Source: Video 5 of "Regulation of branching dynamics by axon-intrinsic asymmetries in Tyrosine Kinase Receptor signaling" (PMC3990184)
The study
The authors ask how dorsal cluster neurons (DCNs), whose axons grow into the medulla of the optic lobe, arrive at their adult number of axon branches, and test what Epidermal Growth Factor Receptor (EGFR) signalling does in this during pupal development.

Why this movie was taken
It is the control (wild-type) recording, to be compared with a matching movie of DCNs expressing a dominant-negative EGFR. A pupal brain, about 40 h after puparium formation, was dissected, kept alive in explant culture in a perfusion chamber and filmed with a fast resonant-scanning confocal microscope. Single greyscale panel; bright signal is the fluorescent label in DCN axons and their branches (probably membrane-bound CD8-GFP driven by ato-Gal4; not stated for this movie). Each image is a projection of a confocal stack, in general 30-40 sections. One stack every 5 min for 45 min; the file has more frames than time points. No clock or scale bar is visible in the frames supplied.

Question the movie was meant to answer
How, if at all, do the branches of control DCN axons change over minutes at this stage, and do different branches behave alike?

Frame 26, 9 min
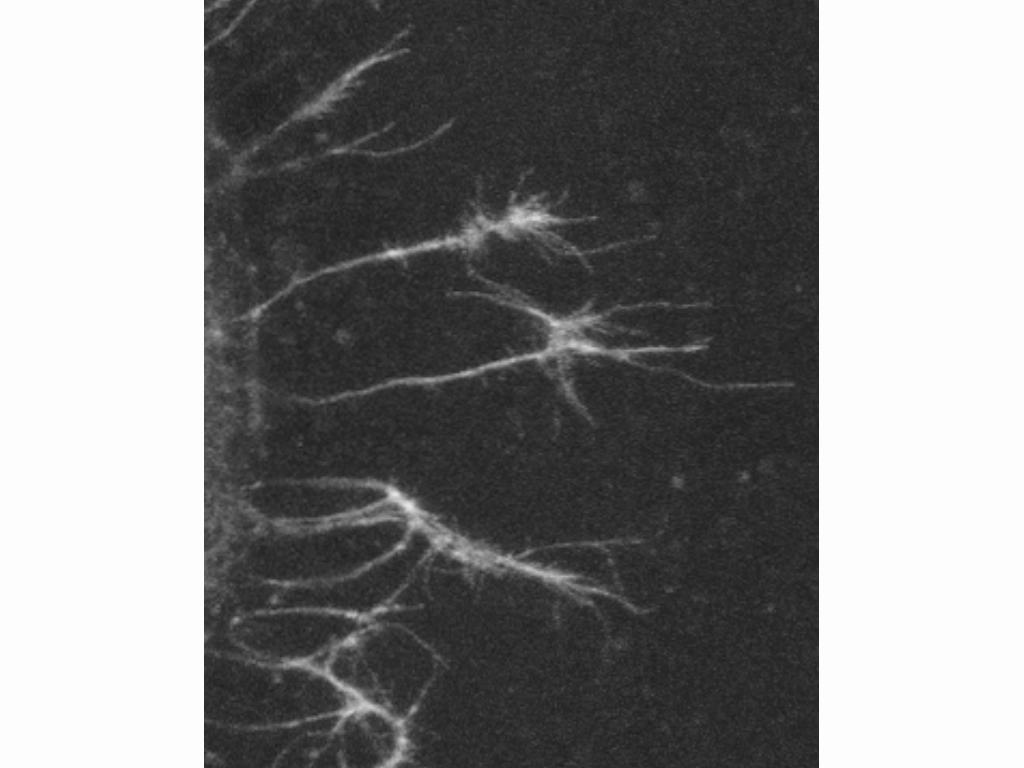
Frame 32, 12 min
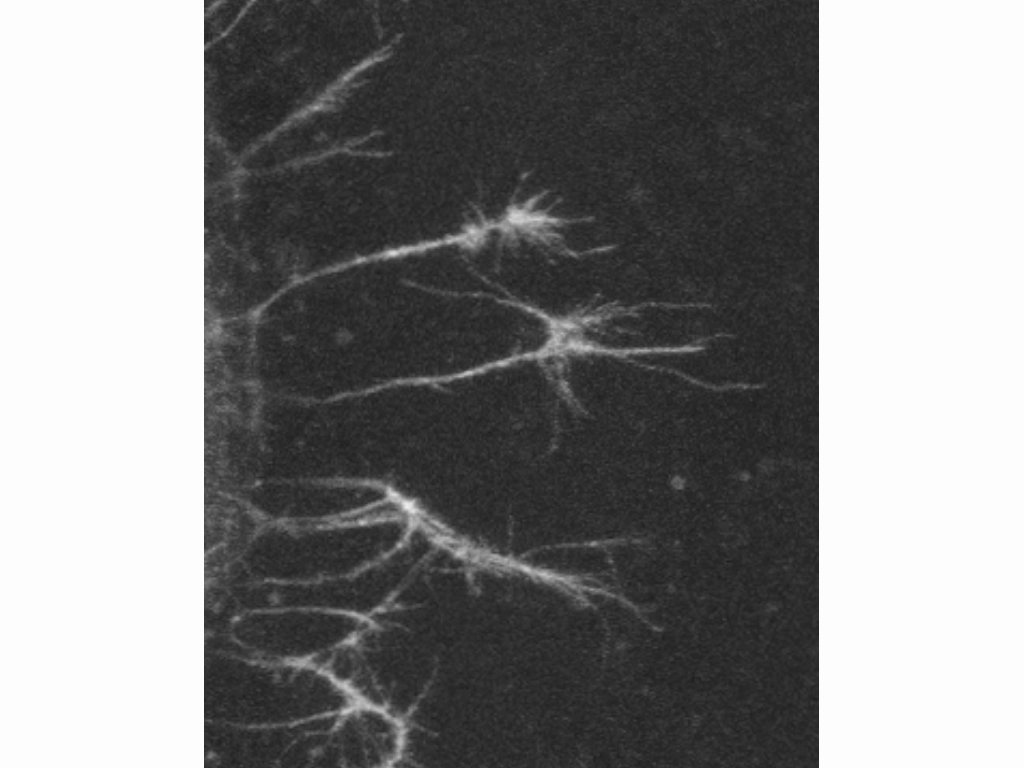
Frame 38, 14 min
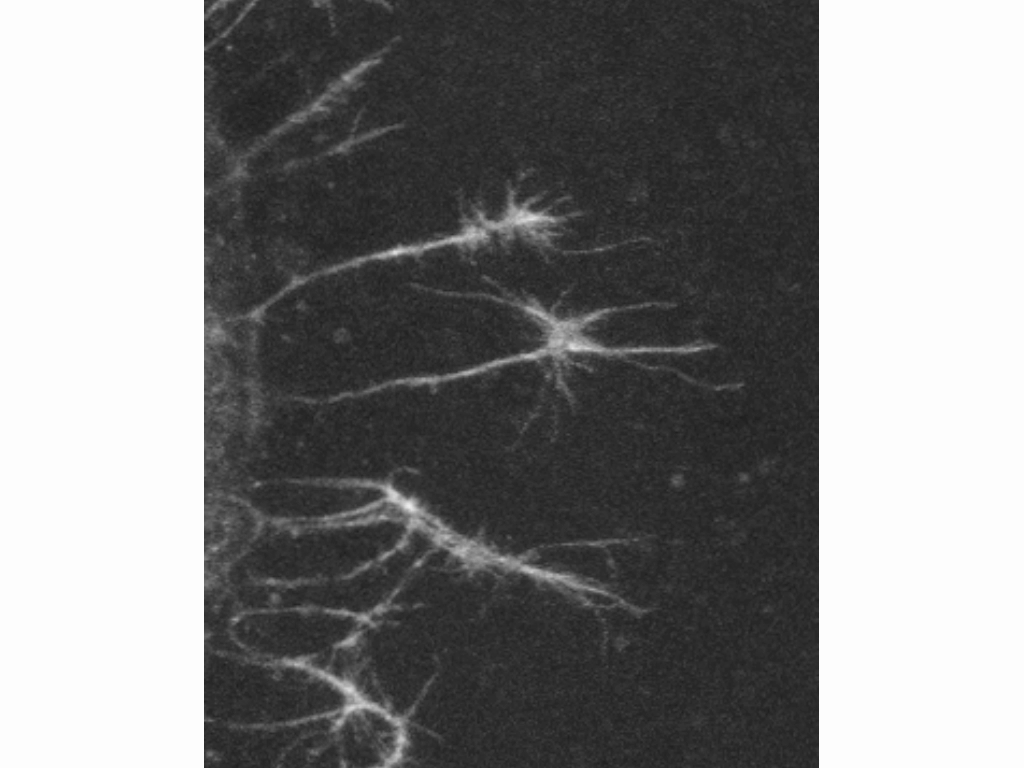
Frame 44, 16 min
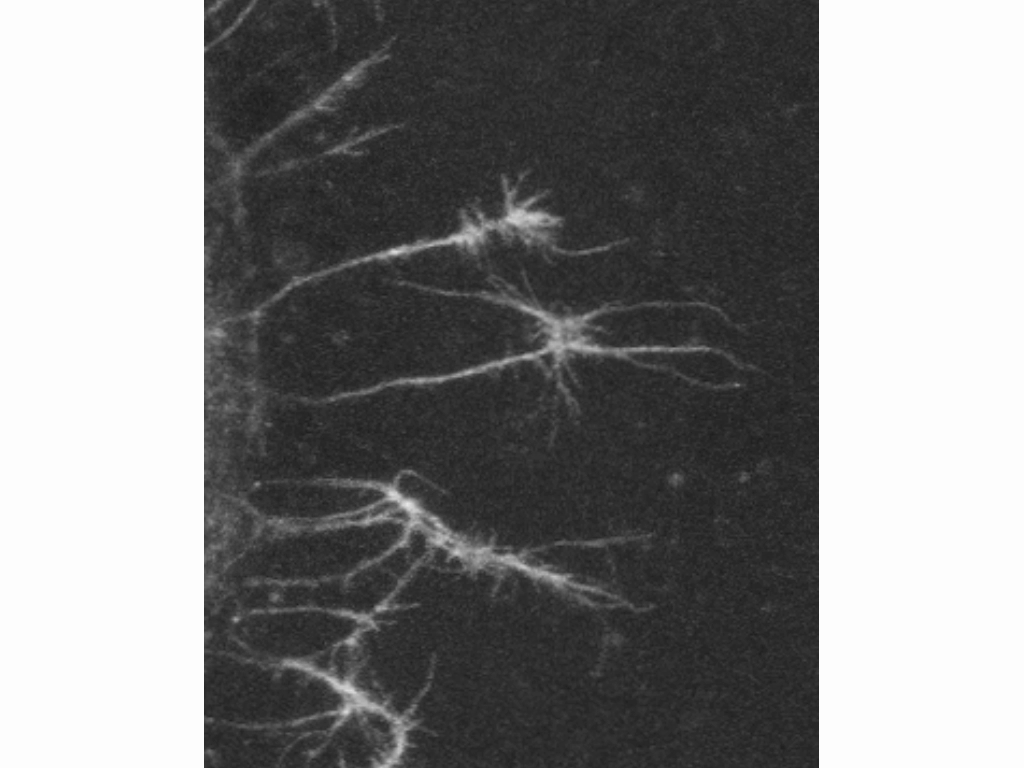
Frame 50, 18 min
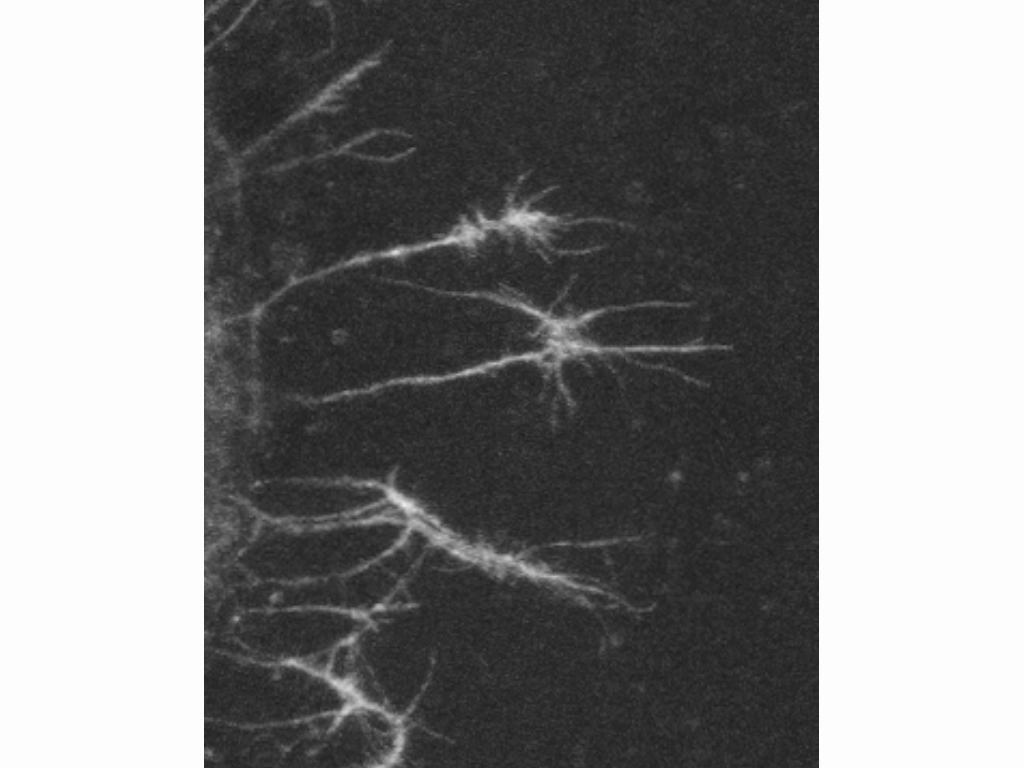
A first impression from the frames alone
The backward branch overshoots, then settles at a nearly fixed length. Seen: the tip makes a large advance near 12 min, reaches its farthest point around 18-25 min, draws back a little, then stays almost still from about 29 min while fine processes elsewhere on the cell keep turning over. This is the clearest apparent passage from exploring to stable. Inference: a local anchor, a boundary near the neighbouring axon or microtubule entry could hold it. An overshoot followed by a held length suggests capture at a place rather than simple exhaustion of growth.

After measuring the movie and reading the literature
An exploring nerve branch overshoots, retreats and parks
In one cultured fly pupal brain, 1 of 4 tracked branches of one axon leapt forward, probed about 7 micrometres farther, drew back to where it had first landed and stayed there to within about a third of a micrometre for the last 8 of 20 images; what held it is untested.

Not tested, because the movie cannot test it: depth, contact, cytoskeleton, and whether the hold lasts. What follows is one branch of four tracked, in one cell of one movie.

Dorsal cluster neurons grow axons into the fly's medulla and send out more branches than they keep. In this control movie one branch grows backwards from the star-shaped end of an axon, beside a neighbouring axon. The first reader saw it overshoot and settle, and that is correct.

The movie contains 20 distinct images. The tip hovers at 453-444 px in images 2-4, leaps about 8 um to 399 in image 5, probes on to 362 by image 10 and draws back to 399. It stays there for the last eight images with a spread of 0.3 um. Drift, bleaching and focus changes are too small to produce this. The resting place is where the branch first landed, and the part beyond it was dimmer. This suggests a thin probe beyond a firmer branch. But the branch does not brighten while held and its base dims, so nothing shows it maturing.

Two of four branches slowed significantly: this one and the upper-right one, which points away from the neighbour and holds within 0.2 um over images 16-20. The lower-right change is not significant (p = 0.13), and the axial tip did not slow. Sector-wise differences show no clear quieting. So neither purely local capture nor a general shutdown fits well.

For capture, the neighbour's shaft puts out short spurs opposite the resting tip (7 of 10 detected; 2% of shifts match). Against it, only 3 of 8 hold images have one, the tip is about 5 um from the shaft in projection, and no bridge is visible. I found this pattern after looking.

The clock needs care. Fig. 7C1-C3, labelled 0, 5 and 10 min, match images 1-3. Either the movie lasts about 95 min and the hold at least 35, or the labels and the legend disagree.

The source paper reports fast, unequal growth and withdrawal, but shows only the first three images and follows no branch. Elsewhere, pupal motor-axon filopodia withdraw only to their last stable adhesion punctum, and R7 filopodia fall into transient and long-lived classes. What is left as new is one unlabelled example in a DCN. Microtubule and adhesion labels, with depth kept, would decide the cause.

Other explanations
1. Local capture at or near the neighbour (about 15%). For: 7 of 10 spurs detected on the facing side of the neighbour's shaft lie within 7 px of the rest point, and 2% of rigid shifts do as well (seen at frames 26, 56, 116). Against: only 3 of the 8 hold images have such a spur; the tip is about 29 px (5 um) from the shaft in the hold with no visible bridge, farther than during the overshoot (16 px); noticed after the fact.

2. Slowing of cell or preparation from light or culture stress (about 20%). For: smaller steps late in the backward and upper-right branches. Against: axial tip unchanged (p = 0.58), and new upward processes in images 18 and 20.

3. Chance pause (about 12%). For: one branch; the axial tip's temporary quiet spell; held tips in Video 6. Against: no run of 8 positions within 5 px in 200,000 random draws of its own earlier steps, but that null assumes steps never slow.

4. Tip leaving the imaged stack (about 3%). Against: steady end brightness and fixed end despite slow drift. Not excluded.

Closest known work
PMC5869020 (passages opened), the nearest: pupal fly motor axons, where filopodia 'retract only to the point of the last stable Nlg1::GFP punctum' and those with puncta live longer. Same: extension, partial withdrawal to a fixed point, persistence. Differs: motor neuron on muscle, with the anchor labelled. Left as new here: one unlabelled example in a DCN branch, whose rest point equals its first landing point.

PMC4728134 (passages opened): R7 growth cones in cultured pupal brains have transient (<8 min) and stable (>60 min) filopodia. Differs: R7 cells; no overshoot to a held length in the passages read.

PMC3990184 (source, opened): same movie, general branch dynamics.

PMC3589824 (abstract only): Notch-mediated mutual inhibition among neighbouring postmitotic fly neurons; not about a held tip.

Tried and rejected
- A tip tracker at 5 noise units and a step fit broke on gaps along the dim branch; replaced by a gap-tolerant, background-subtracted tracker.
- Polar tracking of sister branches mixed neighbouring processes; replaced by tracking along each path. The null spread printed there is inflated because one null strip included other structure.
- Sector-wise frame differences showed no clean onset of quiet, and in the backward sector no clear drop (about 5 grey levels throughout). This went against a cell-wide quieting; that sector also includes the neighbour.
- A skeleton tracker failed to run.
- Tracking of the Video 6 backward branch ran into neuropil, and a second vertical process was unreliable; neither was used.
- Videos 1-4 were not opened: cultured neurons in 1-3, a dynamin-inhibitor comparison in 4.

